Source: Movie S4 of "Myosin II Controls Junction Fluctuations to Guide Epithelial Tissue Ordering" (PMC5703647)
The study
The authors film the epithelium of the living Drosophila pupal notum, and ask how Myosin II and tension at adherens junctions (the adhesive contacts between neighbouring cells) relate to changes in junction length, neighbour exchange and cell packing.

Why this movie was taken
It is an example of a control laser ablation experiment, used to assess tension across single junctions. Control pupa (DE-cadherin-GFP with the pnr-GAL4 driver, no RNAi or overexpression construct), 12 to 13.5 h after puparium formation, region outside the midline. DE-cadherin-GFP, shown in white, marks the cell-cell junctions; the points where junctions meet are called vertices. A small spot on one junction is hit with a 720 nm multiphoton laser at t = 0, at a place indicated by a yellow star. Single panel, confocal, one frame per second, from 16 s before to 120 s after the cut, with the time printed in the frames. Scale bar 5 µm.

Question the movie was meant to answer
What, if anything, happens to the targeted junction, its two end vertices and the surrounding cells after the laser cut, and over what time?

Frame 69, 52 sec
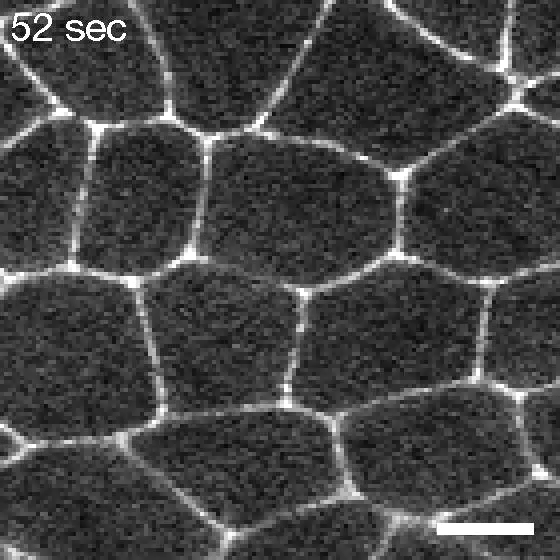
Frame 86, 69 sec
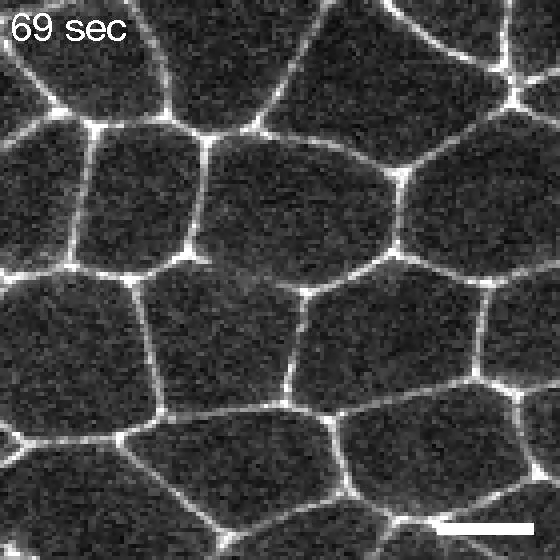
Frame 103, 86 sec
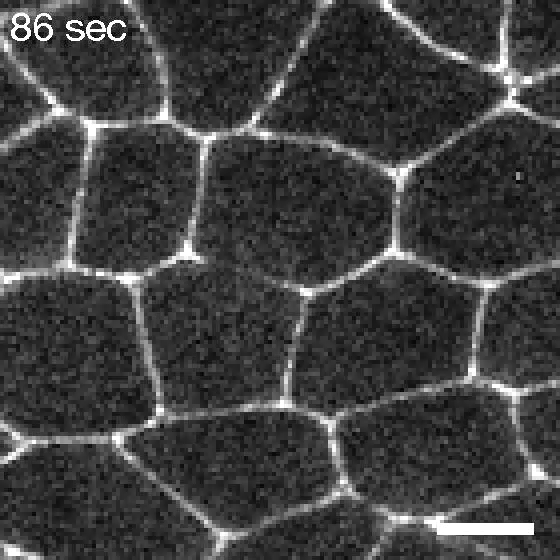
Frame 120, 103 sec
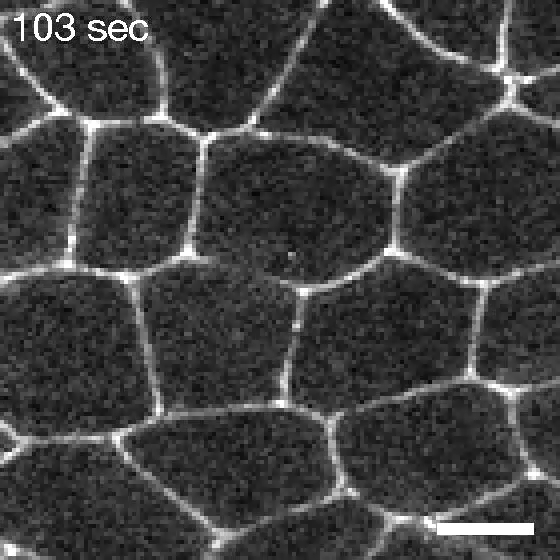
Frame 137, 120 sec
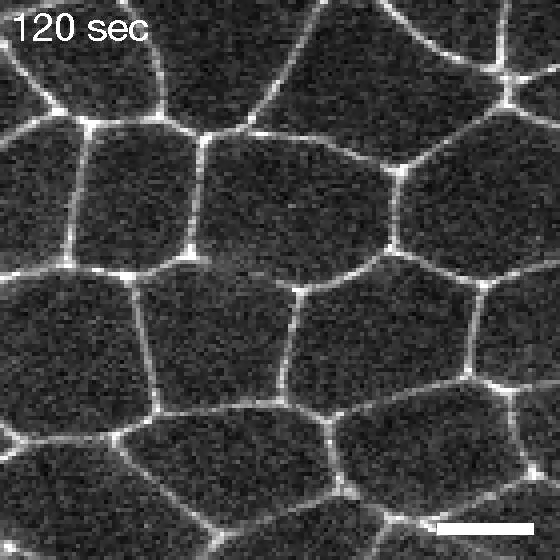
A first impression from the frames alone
The severed junction shortens again from about 90 s although its cadherin belt does not visibly reform. Frames: the end vertices plateau near 6.3-6.4 µm, then approach to about 5.9 µm by 120 s, while the middle more than 3 µm keeps only a faint, unbrightened DE-cadherin-GFP line between two stubs. Known: a passive viscoelastic recoil after one cut should approach a new balance and not reverse. Inference: contractility may return to the damaged contact, for example through new cortical actomyosin, before adhesion is rebuilt. Alternatively, neighbouring junctions may lower their pull. Cadherin does not report tension, so these cannot be told apart here.

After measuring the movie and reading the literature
Laser-cut cell junction lengthens, then partly shortens again
In the one laser cut shown, a cell junction in a fly pupa lengthened for about 80 seconds and then shortened again by about a quarter of what it had gained, while its adhesion signal stayed faint; why it did so cannot be told from this film.

What cannot be settled comes first. This is one cut (1 of 1) in one pupa, with cadherin alone in one focal plane. Repeat cuts, Myosin imaging, a second cut and z-stacks are all missing, so the cause of what follows is untested.

The cut junction does not simply open and settle. It lengthens from 4.63 to 6.17 µm, turns at 81 s (79-83), and falls to 5.79 µm by 120 s, a quarter of its gain, at about 0.66 µm/min. The reader put the turn at about 90 s. None of 20 remote uncut edges in the movie shortens as much in 30 frames, and in uncut tissue 0.6% of 8,243 steps of 30 s do. The field contracts only about 0.16%, and widths of seven uncut edges show no common defocus.

Several measurements weigh against a special event in the cut contact. Two of 24 uncut edges also lengthen and turn back, by smaller amounts but a similar or larger fraction; two others shorten by more than 0.1 µm from peak to end. The next edge in the row lengthens again as the cut edge shortens, and bows more, as it might if it were slackening. The stub gap does not measurably close. Even which end moves depends on the reference: the left, by 81% of the return, against the field average; the right in raw pixels; both equally against the next vertex in the row.

The cadherin part mostly holds. A faint line persists at 20-29% of its starting strength after bleach correction. It brightens slightly late on, from about 25 to 31 units, so "unbrightened" is not exact.

A local change in active forces is the likeliest cause (about 0.6), but renewed pull by the damaged contact and reduced pull by its neighbours are equally open; a spontaneous fluctuation is the main alternative (about 0.25), since the paper shows these are general. The first reader's inference, contractility before adhesion, is allowed but not supported.

All three ablation plots in the paper, Figs 6B, 7C and S6B, show displacement at 10 s, and no later time course was found in the text, mmc1 or mmc2 passages read. The nearest paper opened, on Xenopus junction cuts, stops at 45 s. What remains new is a single example of late re-shortening, and a caution that two minutes after a cut need not be a passive plateau.

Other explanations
1. Neighbours lower their pull (about 0.3, inside the active reading). For: VR-h regains 0.21-0.24 µm and bows more. Against: against the field average the left end moves more, and there d-VL does not lengthen and s-VL gains only 0.10 µm. Not excluded.
2. Ordinary spontaneous fluctuation (about 0.25). For: fluctuations are general in this tissue, persistence length about 0.5 µm (Fig 2D); 0.6% of uncut 30 s steps are as large; s-o and p-r also turn back. Against: no uncut edge in this movie matches its size; 0.66 µm/min exceeds the plotted whisker of about 0.19, though those velocities are heavily smoothed and not like for like.
3. Tilt or focus change of this contact (about 0.1). For: single plane. Against: widths of 7 uncut edges changed at most 0.05 µm from peak to end with no common broadening; their bleach-referenced intensity is steady, 0.85 to 0.83. Uncut edges did not all keep their length (f-g -0.20 µm). Tilt of the cut contact alone is not excluded.
4. Drift, splice, zoom or tracking error (below 0.03). Two template sizes agree, field strain is small, and inter-frame differences jump only at the laser flash. The field does drift left, which affects which end appears to move, not the length.
5. Laser-evoked calcium contraction of a bordering cell (sub-case of the active reading). For: calcium release contracts Drosophila cells within a minute. Against: area loss here is only about 2% and starts about 80 s after the cut; no calcium was imaged.

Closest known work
PMC6424563 (anillin, Xenopus; passages opened) is nearest in method: E-cadherin-labelled junction cuts with vertex separation over time, followed to 45 s, the last time vertices could be tracked. Different: it ends before the turn seen here.
PMC5703647 (source; passages and figures opened): same cut, 10 s readout; fluctuations only in uncut junctions.
PMC10366990 (recoil protocol; passages opened): about 90 s of imaging to include the plateau; no reversal in those passages; warns that a weak laser only bleaches.
PMC6893293 (calcium uncaging; passages opened): contraction within a minute, possible mechanism, no junction cut.
Left as new: one example of a cut notum junction re-shortening after about 80 s. Marinari et al. 2012, cited for the method, was not opened; ten searches of titles and openings found no such report, a weak negative.

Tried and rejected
Global drift or contraction as the cause: field strain about -0.16%, rejected. Noise: two template sizes and a bootstrap break time, rejected. First tracking run failed on a coordinate offset and was redone. Segmentation-based control in S1/S2 had heavy tails (S1 4.7%; S2 wider still) and was replaced by forward-backward patch tracking. Exponential recoil fit (tau about 95 s) did not predict the plateau and is not used. Stub-gap closure: 3.2, 3.1, 3.1, 2.7, 3.1 µm, no claim. Vertex angles (left 116, 126, 120 degrees; right 111, 126, 125) follow from geometry and do not pick a cause. "Mainly one end moves back" was dropped from the headline: it holds for eight reference sets but not in raw pixels or against the next vertex in the row. "Uncut edges keep their length" was withdrawn: 2 of 24 shortened by more than 0.1 µm.

